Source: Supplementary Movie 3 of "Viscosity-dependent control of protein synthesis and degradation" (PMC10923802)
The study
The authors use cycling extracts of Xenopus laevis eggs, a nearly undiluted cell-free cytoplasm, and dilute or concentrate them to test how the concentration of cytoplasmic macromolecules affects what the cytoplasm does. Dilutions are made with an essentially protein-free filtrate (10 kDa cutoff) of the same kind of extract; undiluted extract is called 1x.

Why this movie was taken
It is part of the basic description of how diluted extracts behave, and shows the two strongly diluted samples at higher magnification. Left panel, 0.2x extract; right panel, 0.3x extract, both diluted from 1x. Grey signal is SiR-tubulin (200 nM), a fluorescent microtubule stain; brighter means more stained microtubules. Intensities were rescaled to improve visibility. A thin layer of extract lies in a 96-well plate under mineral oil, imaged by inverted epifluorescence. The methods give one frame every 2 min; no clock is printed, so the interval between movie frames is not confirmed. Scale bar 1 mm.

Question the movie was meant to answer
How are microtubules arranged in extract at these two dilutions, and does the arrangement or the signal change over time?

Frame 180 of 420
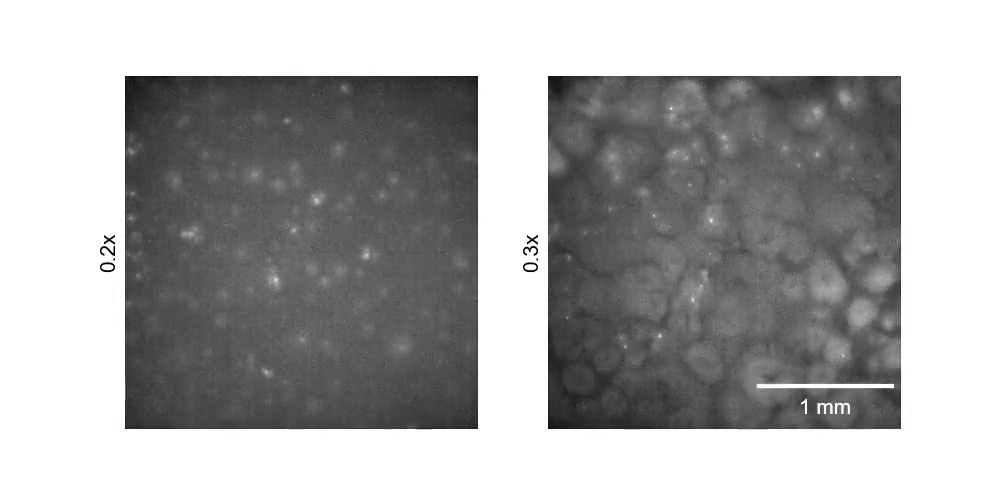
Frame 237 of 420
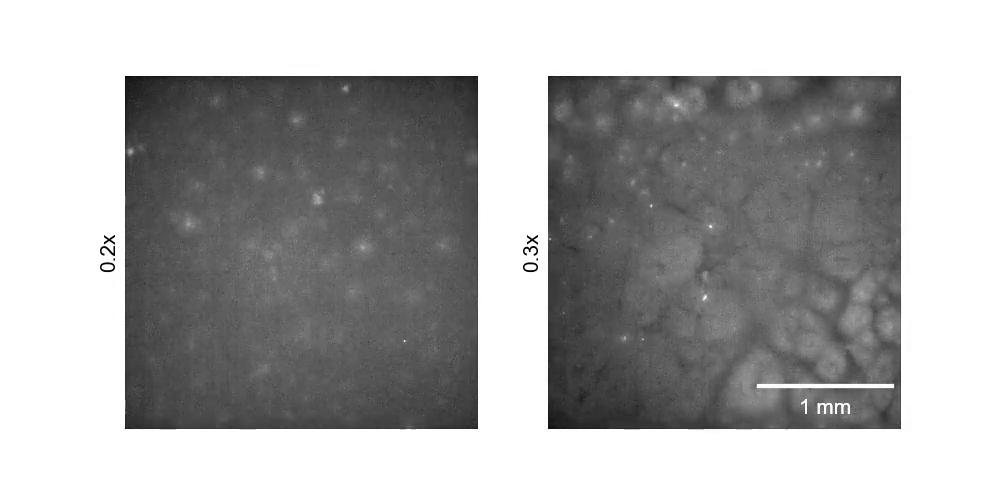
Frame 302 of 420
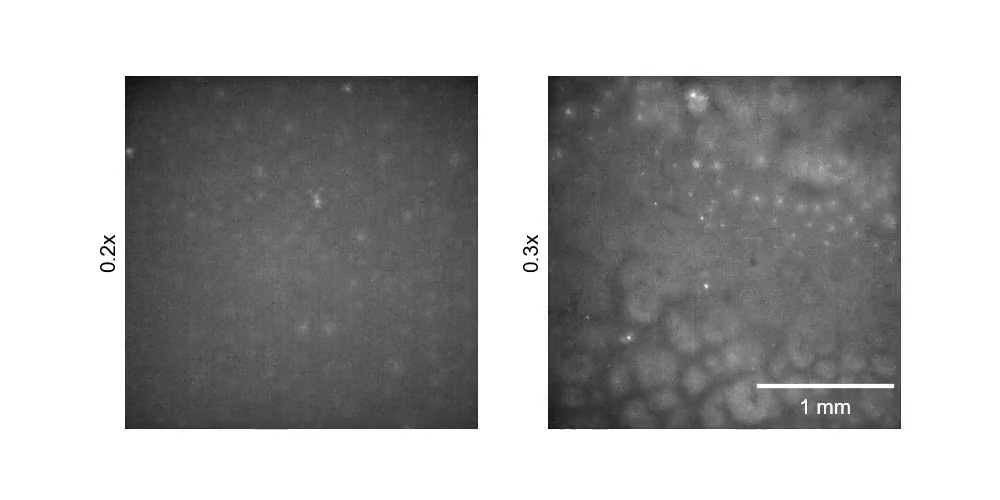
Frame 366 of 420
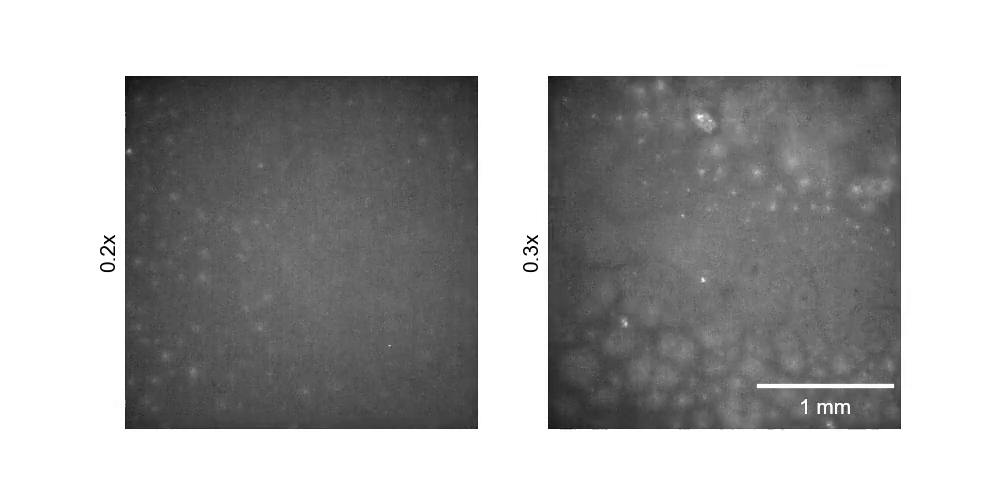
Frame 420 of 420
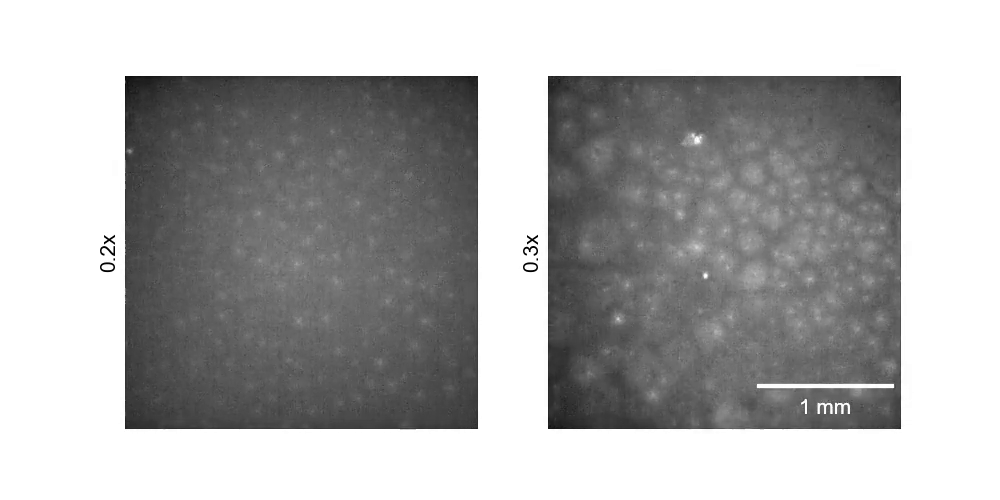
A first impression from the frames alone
Compartment borders return at the same places and remain faintly visible while microtubules are gone. In the kymograph, dark lines separating bright blocks continue at nearly the same positions through many losses. Close-ups at frames 156, 180 and 237 show thin dark curved outlines in cytoplasm that has already lost most SiR-tubulin signal. A spatial template therefore seems to survive disassembly. It could be membranes, mitochondria or another organelle network displaced by earlier asters, long-lived border proteins, or surviving nucleators at compartment centres. Dim residual polymer could also draw the outlines.

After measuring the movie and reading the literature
Egg cytoplasm partly remembers its compartment borders
In diluted frog-egg cytoplasm, faint traces of the borders between cell-like compartments outlast each mitotic loss of microtubule signal and the next pattern resembles the last one more than chance, but most borders move and the likeness is gone within a few cycles.

Frog-egg cytoplasm in a dish divides itself into cell-like territories of microtubules with dark borders, and each mitosis dissolves most of the microtubule signal. Do the borders outlast the loss and return in place? What carries any memory could not be tested: only tubulin was stained, and nothing was mixed or perturbed.

Losses sweep the 0.3x well as waves, so I compared each place at its own stage. The outlines are real. In 10 of 10 losses, borders traced beforehand keep about a quarter of their contrast (-0.137 to -0.0345; shifted controls near zero), and all 10 survive removal of fixed camera or plate texture, though they weaken late in the movie. The reader's frames fall at this stage.

Return in place is only partial. Each pattern resembles the next in 11 of 11 pairs, mean correlation 0.50, falling to 0.24 and 0.12 and then chance. With fixed texture removed the next-cycle likeness remains in 11 of 11, but at two cycles in only 1 of 10; that correction also removes true slow pattern, so longer memory is unproven. Border overlap is 28% against 13% by chance: most borders move, and none of the excess remains after five cycles. The kymograph exaggerates permanence.

In the companion movies 14 of 14 measurable wells show next-cycle recurrence; 12 are not the main movie's own wells. Six wells could not be measured, and thin outlines could not be resolved there.

Candidate new asters avoid the old border lines and start in formerly bright areas in 10 of 10 cycles, but their mean distance from borders is clearly above chance in only 3 of 10. Borders visible during loss return a little more often than invisible ones, in 8 of 9 cycles (32% against 26%), and the loss image predicts the next pattern less well than the old interphase does. So the outlines may be a passive trace. Organelles or nucleators kept inside compartments would fit; asters are known to move organelles. Leftover microtubules are nearly as likely: outline and border widths match and signal does not return to its starting level.

The source text, Fig. 1 and the Supplementary Information do not report this. Earlier extract work over 14 cycles implies continuity of compartments; the measured, fading overlap is what is left as new, with the founding 2019 paper unread. Co-staining membranes, or gentle mixing during a loss, would decide.

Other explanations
1. Leftover or stable microtubules draw the outlines (about 40%). FOR: outline and interphase border profiles have similar width (a weak copy), and minimum flank signal is 1.13 of frames 1-9; some aster centres in extract resist nocodazole (PMC12516129). AGAINST: relative residual contrast does not fall steadily with depth of loss (about 0.40, 0.33, 0.26, 0.28, 0.35 across rising drop bins; the first three do fall). Not excluded.
2. Persistent nucleators at compartment centres set the pattern, borders secondary (about 40%, overlaps with the best explanation). FOR: candidate asters start in formerly bright areas, 10 of 10. AGAINST: distance test weak, 3 of 10. Cannot be decided here.
3. Plate or illumination texture as main cause (under 5%): a fixed component exists, but lag-1 recurrence (11 of 11) and outlines (10 of 10) survive its removal. It, or a genuinely slow pattern, may supply much of the lag-2 correlation.
4. Wave timing error, pixels not yet lost (about 10% contribution): local phase maps used; contrast persists where the drop is large.
5. Bright debris (under 5%): masking leaves 0.50, 0.24, 0.11 at lags 1-3.
6. SiR dye in membranes or excluded volume: a way of seeing organelles; not testable here.

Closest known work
Nearest: PMC7755385 (passages opened). Same: cycling extract with SiR-tubulin, waves of microtubule loss, kymograph over 14 cycles, compartments reappearing; compartments divide only with centrosomes, which implies continuity. Left as new: measured overlap of patterns between cycles, its decay, faint outlines during loss, and recurrence over dilutions.
PMC12516129 (passages opened): acentrosomal asters in border zones, centres resist nocodazole; no mitotic carry-over in the passages read.
PMC12979205 (passages opened): low-microtubule borders over several cycles without membranes; compartments coarsen by aster invasion; no memory measurement in the passages read.
PMC7759381 (passages opened): organelles, ER and F-actin move with asters; supports organelle patterning.
PMC8465277 (passages opened): review, repeated division of compartments. PMC11237086 (passages opened): waves and concentration; no border positions in the passages read.
Cheng and Ferrell, Science 2019, was not found in the searches and not opened; it may hold qualitative evidence.

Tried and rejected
Plate texture as main cause (lag decay; removal); debris; wave timing as full explanation; drift as full explanation; outlines as a different shape from interphase borders (similar profiles); permanent template (chance overlap at lag 5); secure memory beyond one cycle (1 of 10 at lag 2 after texture removal); 0.1x well as no-cycle control (not measurable). Correction: an earlier draft said Movie 2 covered 0.4x-1.4x; 1.4x was not measurable, the range is 0.4x-1.2x.

